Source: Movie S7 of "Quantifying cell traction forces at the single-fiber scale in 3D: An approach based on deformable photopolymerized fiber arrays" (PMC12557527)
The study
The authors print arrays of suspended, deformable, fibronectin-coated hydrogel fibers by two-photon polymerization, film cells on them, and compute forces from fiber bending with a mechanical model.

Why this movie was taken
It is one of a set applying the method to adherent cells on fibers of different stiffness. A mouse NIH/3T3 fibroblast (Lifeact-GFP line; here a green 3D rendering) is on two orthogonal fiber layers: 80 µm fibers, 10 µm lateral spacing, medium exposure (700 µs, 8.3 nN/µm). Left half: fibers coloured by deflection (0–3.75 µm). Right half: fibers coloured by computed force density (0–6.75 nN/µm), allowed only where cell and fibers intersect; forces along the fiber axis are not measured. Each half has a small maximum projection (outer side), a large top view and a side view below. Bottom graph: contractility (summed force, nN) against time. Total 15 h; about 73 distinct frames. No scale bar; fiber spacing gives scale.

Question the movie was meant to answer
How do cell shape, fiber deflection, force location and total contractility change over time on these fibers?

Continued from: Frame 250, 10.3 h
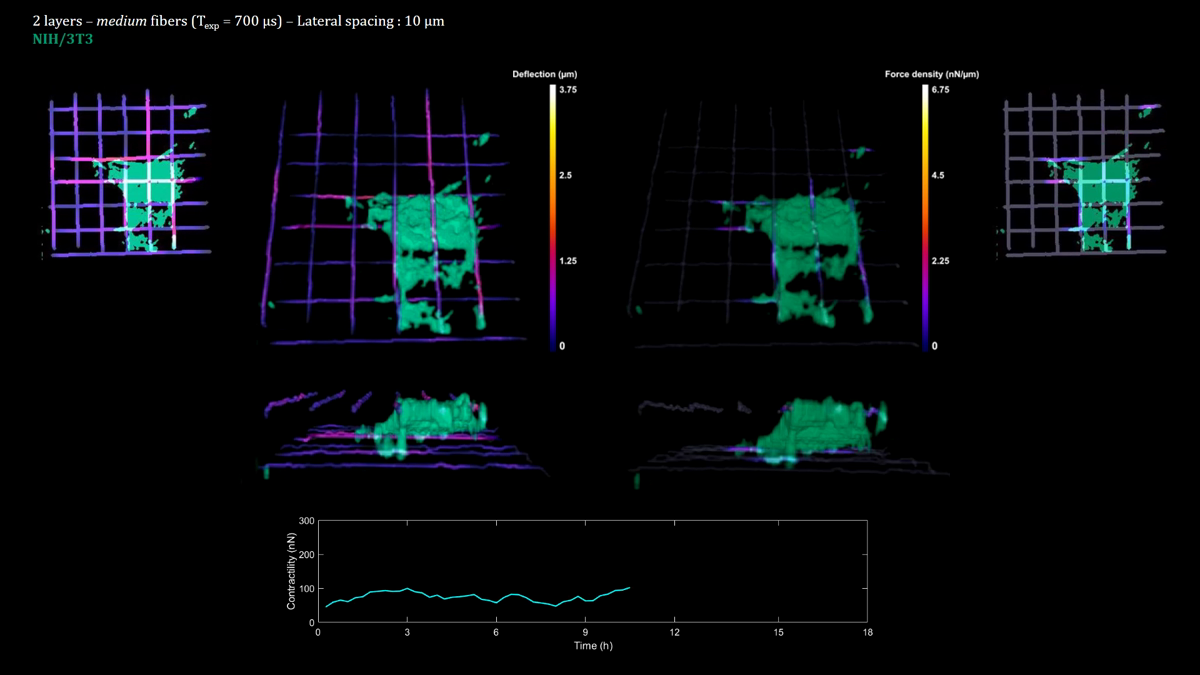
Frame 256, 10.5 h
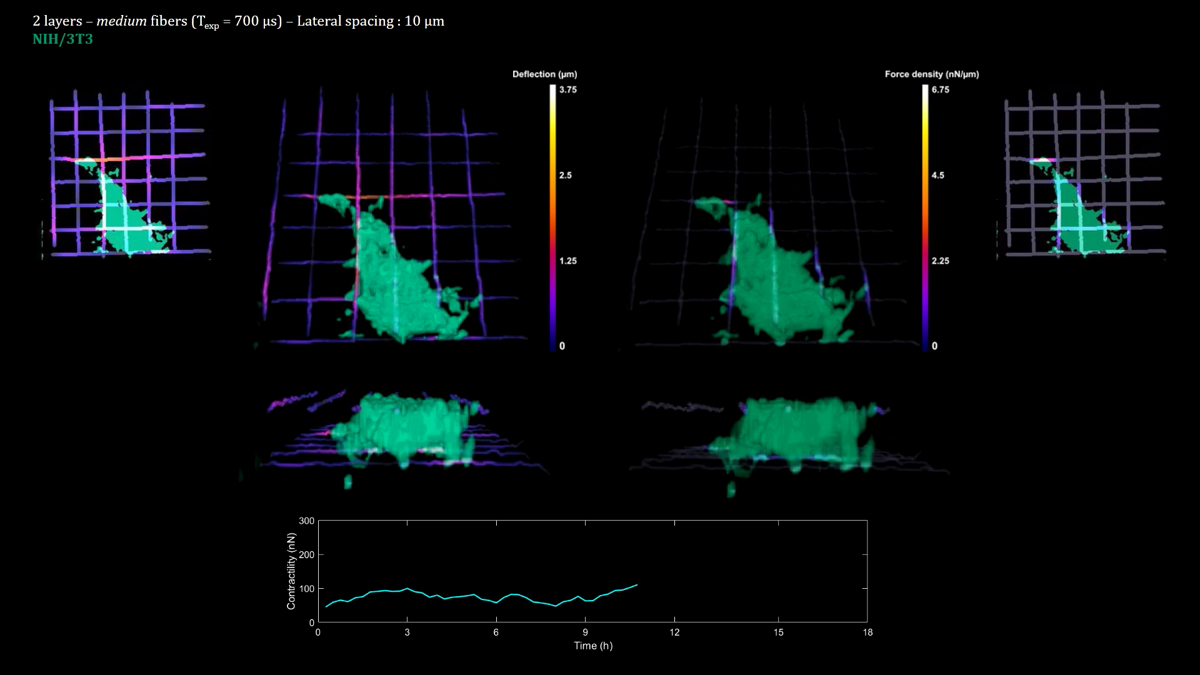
The fibroblast shifts its body toward the patchy front and steps back to the side it abandoned at 9.3 h, while its total pull rises from about 103 to 112 nN. Within about 15 minutes the body moves roughly two fiber spacings lengthwise and one sideways. A continuous sheet replaces the gap and patches, so those patches were probably advance parts of a thin front that has now filled in.

The old body site shrinks to a narrow tail and a remnant reaching back along a lower fiber, where one of the 10.3 h processes began. That fiber bends further, to about 2 µm, and carries force at the remnant, suggesting adhesions that resist the body's departure. The regained upper fiber now bends along the cell's flank, while the former middle and far-flank fibers relax. In side view the thick body meets the lower layer across a broad base, with force beneath it. Actomyosin is probably loading these new anchors before the tail releases, so total force climbs despite the move.

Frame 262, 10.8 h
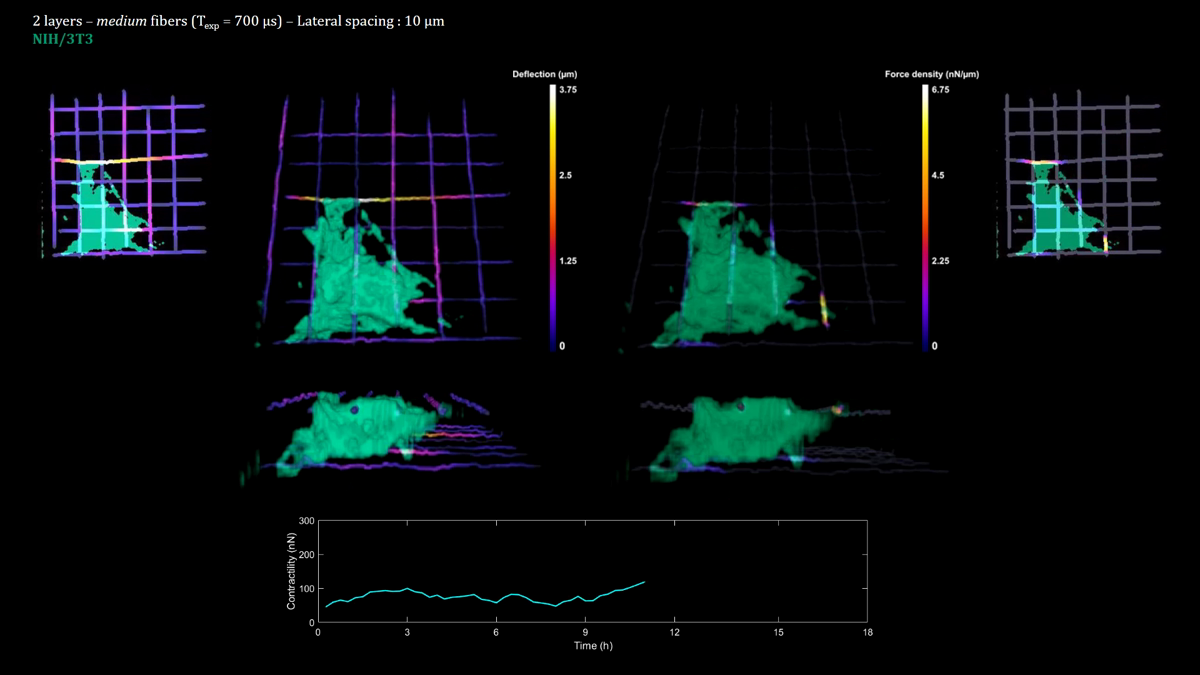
The fibroblast takes another sideways step, about one fiber spacing in the same direction, and pulls harder, from about 112 to nearly 120 nN. The strand to the bent lower fiber is replaced by a broad column. This revises my 10.5 h reading: the remnant there now looks more like a foothold guiding the step than a tail resisting it. That fiber bends to roughly 3 µm or more, and force density rises to about 4.5 nN/µm at the contact, suggesting reinforced adhesions under actomyosin tension.

The upper fiber that was the bent flank now lies beneath the body and has relaxed, probably because pulls from either side partly balance. Beneath, the broad base gives way to a slanted leg on the leading side and a narrower foot under the rear.

At the rear, tapered processes and small fragments point to the fiber being left, which still bends. Its intense force segment probably marks thin trailing strands, though it lies near the fiber's end, where the fit may be less certain.

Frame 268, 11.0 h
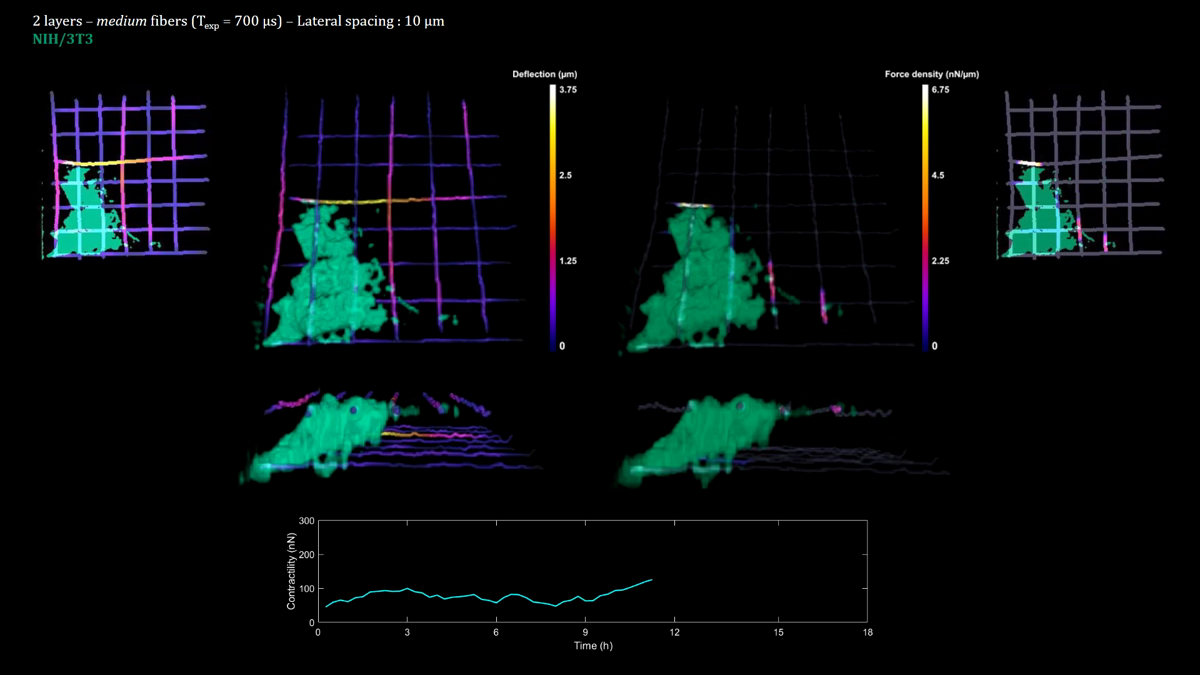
The fibroblast pulls its rear in and carries on the same sideways step, narrowing its main hold from three upper fibers to about two. The trailing flank lets go of the fiber it still covered at 10.8 h, leaving thin fragments. That fiber now bends by roughly 1.5–2 µm and carries force beside the fragments, while the fiber left earlier relaxes and its intense segment weakens to about half. This sequence fits adhesions unloading in turn as thin strands fail, supporting the trailing-strand reading. In side view the body leans toward the step over a long leg, with short feet behind.

The column on the bent lower fiber has drawn back, leaving a small gap in the rendered actin, yet force there is concentrated to near the scale's top. A few thin adhesions probably still hold it. Contractility edges up to about 125 nN, but the hot spot lies close to that fiber's end, where bending it takes more force and the fit may be less certain.

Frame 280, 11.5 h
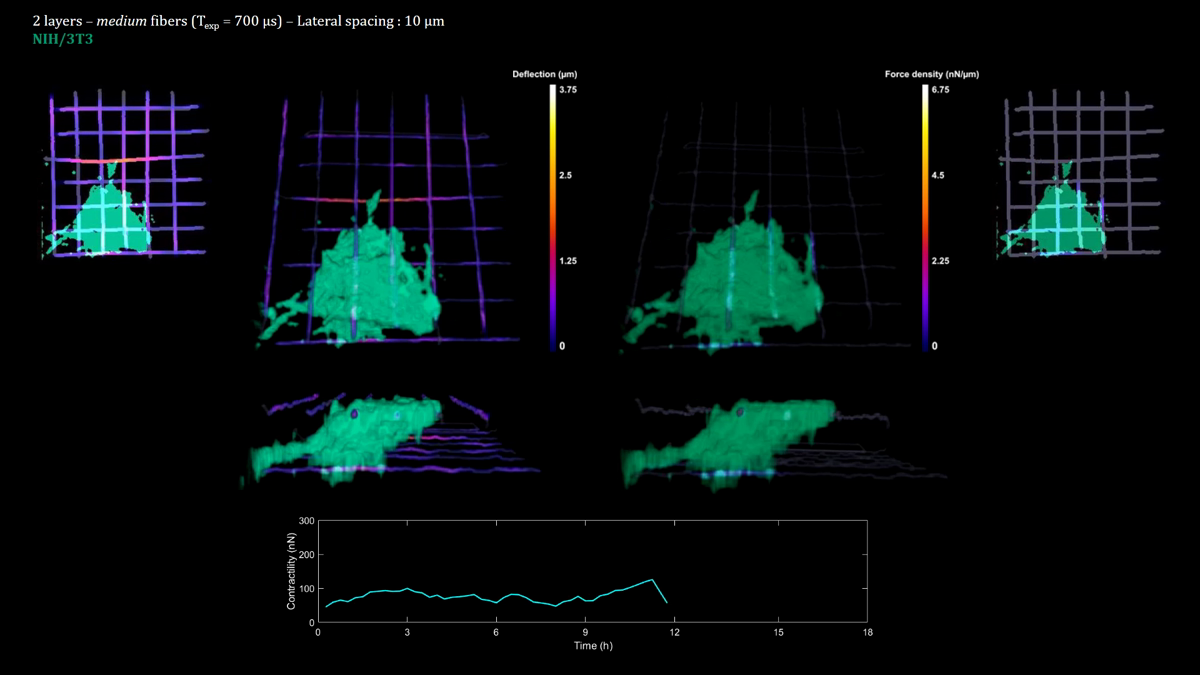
The fibroblast reverses its sideways step and loses its most heavily loaded anchor, while the measured pull halves. By about 11.2 h its column has broken into fragments near the strongly bent lower fiber, while the body advances toward the fibers it was leaving. A process there reaches an upper fiber and carries force; by 11.5 h the body has moved over by about one spacing, and its broad edge lies there. The strands I read at 11.0 h as failing tethers may therefore have been footholds for this return.

Contractility falls from about 125 to 90 nN while the hot spot still holds about 5–6 nN/µm, and as force on the strands' upper fiber eases; it then drops to about 57 nN as the hot spot disappears. Spread over some 8 µm, that contact carried roughly 40 nN, enough to account for the second drop but not the first. Adhesion failure probably releases stored tension faster than new contacts, including a broad, lightly loaded base, can be loaded. The lower fiber remains bent by about 1.5 µm without assigned force, so a thin process pointing to it may be pulling unmeasured, or the fiber has not fully recovered. Branched tail strands still mark the abandoned flank.

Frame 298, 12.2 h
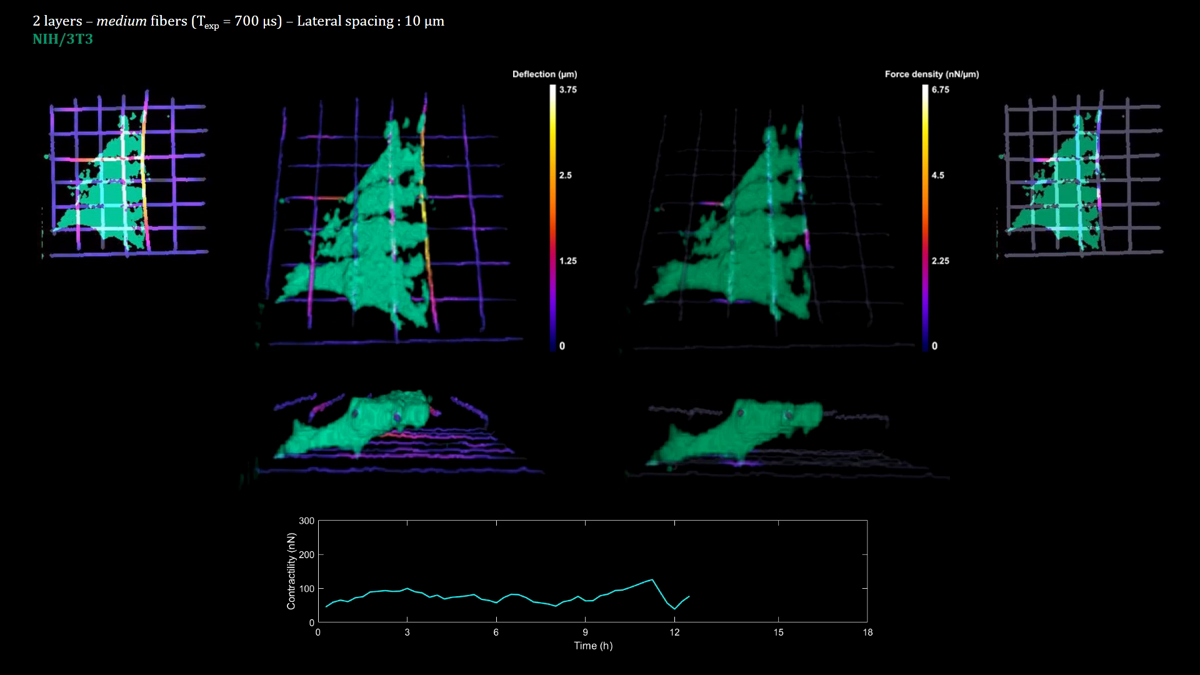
The fibroblast rebuilds its tension by releasing its broad base and spreading lengthwise along the upper fibers, back toward the bent lower fiber it lost at 11.5 h. By 11.7 h the base has left the end lower fiber, leaving only a slanted arm there, and contractility bottoms near 40 nN. Patchy protrusions appear ahead at the same time. By 12.0 h they form a lobe that looks separate from the body, and by 12.2 h a nearly continuous triangular sheet, so thin actin probably linked them throughout. The main body lengthens from roughly 30 to 55 µm as the arm shortens to the next lower fiber.

The upper fiber regained in the return is now the main flank anchor. It bends to nearly 3 µm under moderate force density, as expected for pulling nearer its flexible middle. Contractility recovers to nearly 80 nN, probably as actomyosin loads the new adhesions. The lower fiber stayed bent throughout and regains assigned force where the sheet meets it, favouring my thin-process reading at 11.5 h over incomplete recovery.

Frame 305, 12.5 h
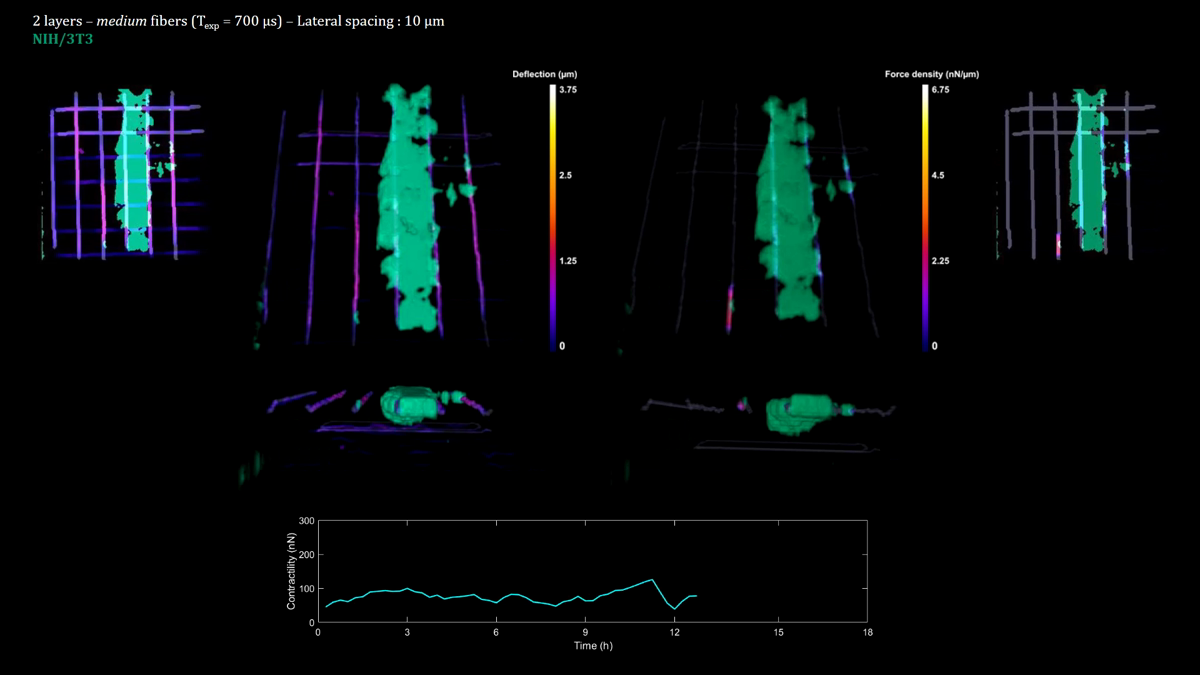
The fibroblast drops its wide triangular hold and becomes a narrow strip about 65 µm long, filling one gap between two upper fibers, without a loss of measured tension. Within about 15 minutes the sheet and slanted arm withdraw from the flank they covered, while both ends extend along the fibers. A tiny actin remnant stays on the abandoned middle fiber and carries about 2–3 nN/µm there, probably a last adhesion holding on as the rear pulls away. On the opposite flank, small actin patches reach the next upper fiber, so the cell may be probing it; that fiber reads about 1 µm, no more than fibers with no cell on them, so it need not be under load.

The former main anchor relaxes from about 3 µm to about 1 µm or less, perhaps because an elongated cell pulls mostly along the fibers, where force goes unmeasured. Contractility holds near 80 nN. No leg is visible below, but most lower fibers are missing from this reconstruction, so release there, and the total, are uncertain.

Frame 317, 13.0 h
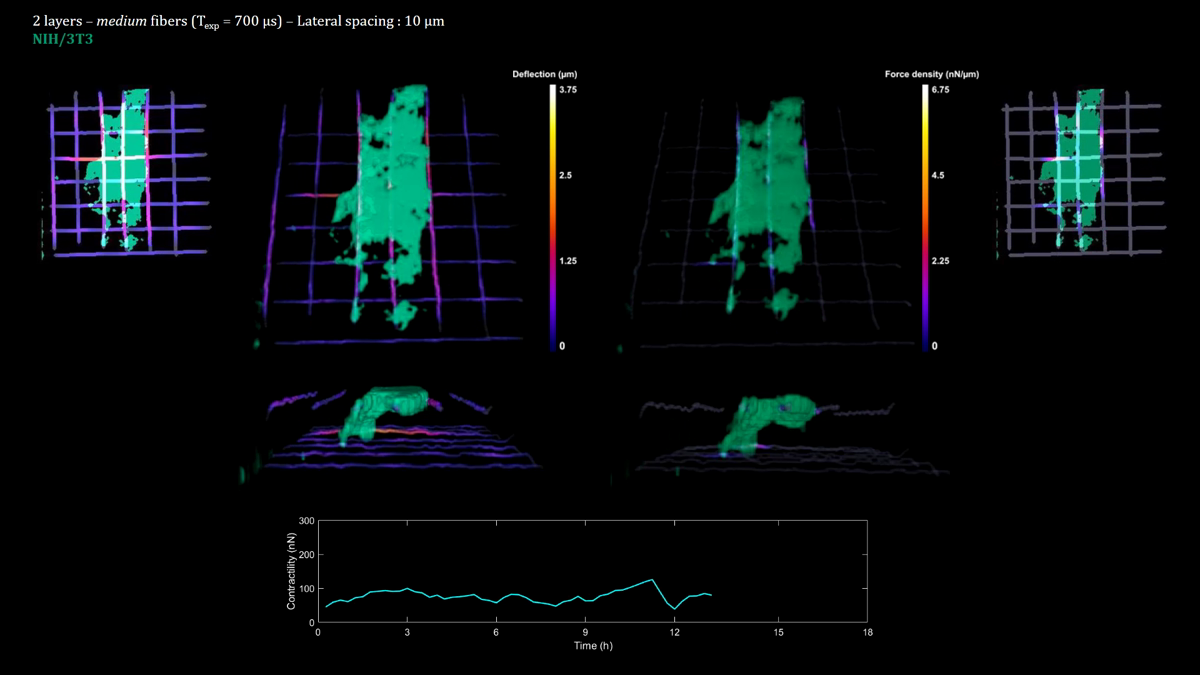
The fibroblast tests both flanks, then steps back onto the upper fiber it left at 12.5 h and plants a new leg on the lower layer. At 12.8 h it sends a small lobe to that fiber while its patches still contact the bent fiber on the opposite flank. By 13.0 h those patches are gone and that fiber has relaxed, whereas the lobe side has filled into a sheet spanning three upper fibers. The remnant I took for a rear adhesion thus lay on the fiber the cell soon regained, although its force had mostly faded beforehand.

With the lower fibers visible at 12.8 h, no leg reaches them and they are nearly straight, so the earlier release was real. The new slanted leg then bends one by roughly 1.5–2 µm within about 15 minutes, probably as fresh adhesions take actomyosin load. One end of the strip meanwhile breaks into patches. Contractility stays near 80–85 nN, so new loading roughly offsets release.

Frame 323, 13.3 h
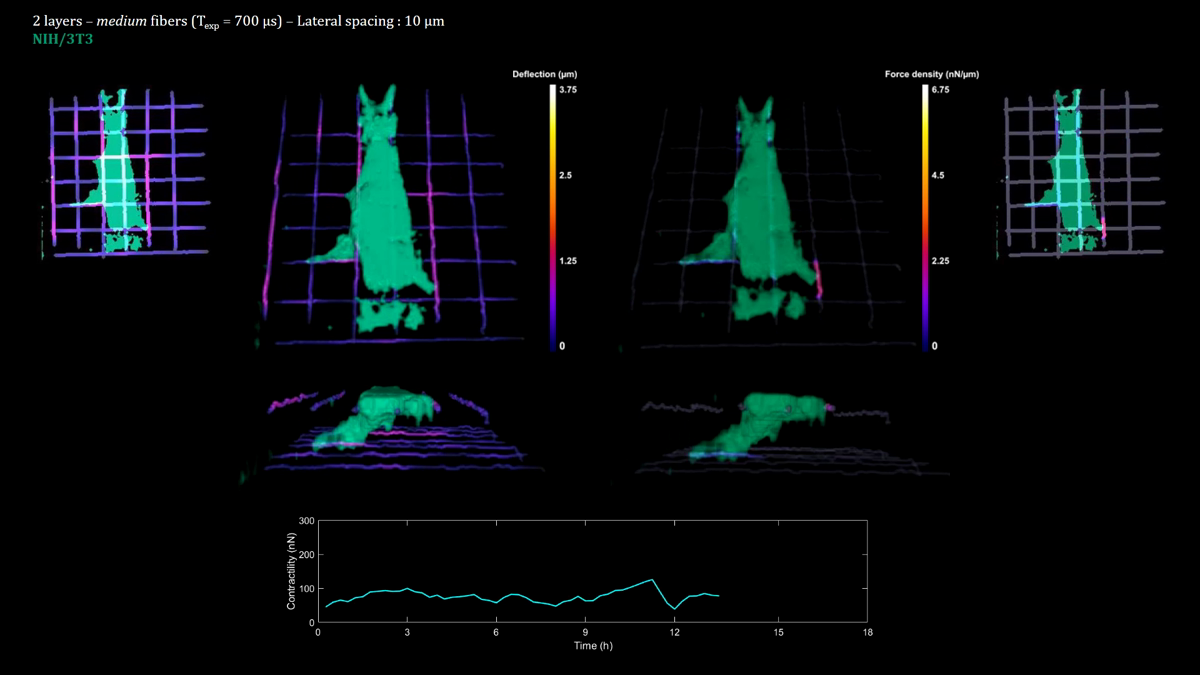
The fibroblast completes the sideways step begun at 13.0 h, moving most of its body into the next gap between upper fibers and shifting its lower foothold. Its far end withdraws from the flank fiber it had covered, leaving two short horns along the two central fibers, probably where adhesions hold while the edge between them draws in. The opposite end stays broad, and its patches have merged into larger ones, suggesting a thin, active front more than a retracting end.

One corner there still reaches the flank fiber, where force density rises to about 3 nN/µm although the fiber bends little more. The load sits nearer the fiber's stiff end, perhaps on a few remaining adhesions.

The lower fiber bent at 13.0 h relaxes to about 1 µm as a pointed leg extends along another, two spacings toward the broad end. Contractility holds near 80 nN, so anchors are exchanged with little net loss, although pull along the leg's fiber goes unmeasured.

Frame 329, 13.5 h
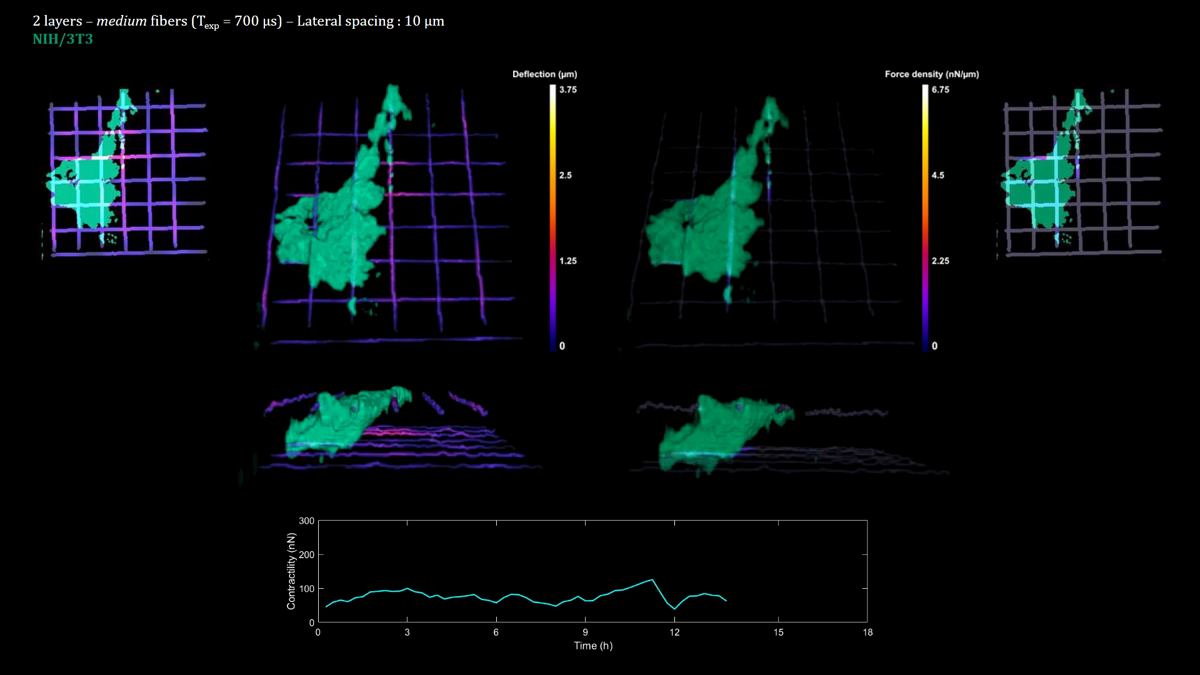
The fibroblast pours its body toward the pointed leg, turning that narrow foothold into a broad one and giving up its strip-like shape within about 15 minutes. The body moves one to two fiber spacings sideways and becomes a wide mass sloping from the upper fibers down to the lower layer. The leg therefore acted as a guide for the step, with actomyosin probably drawing the cell onto it.

The patches at the formerly broad end have nearly all gone, so I was wrong at 13.3 h to favour an active front there. The loaded corner on the flank fiber has also let go, and its force has vanished. At the other end, the horns give way to a thin, broken tail still reaching the fiber being left, where small fragments carry little force.

Contractility drops from about 80 to just over 60 nN, and force density is low under the new base. Old adhesions probably released before the new contacts were fully loaded, although pull along the fibers remains unmeasured.

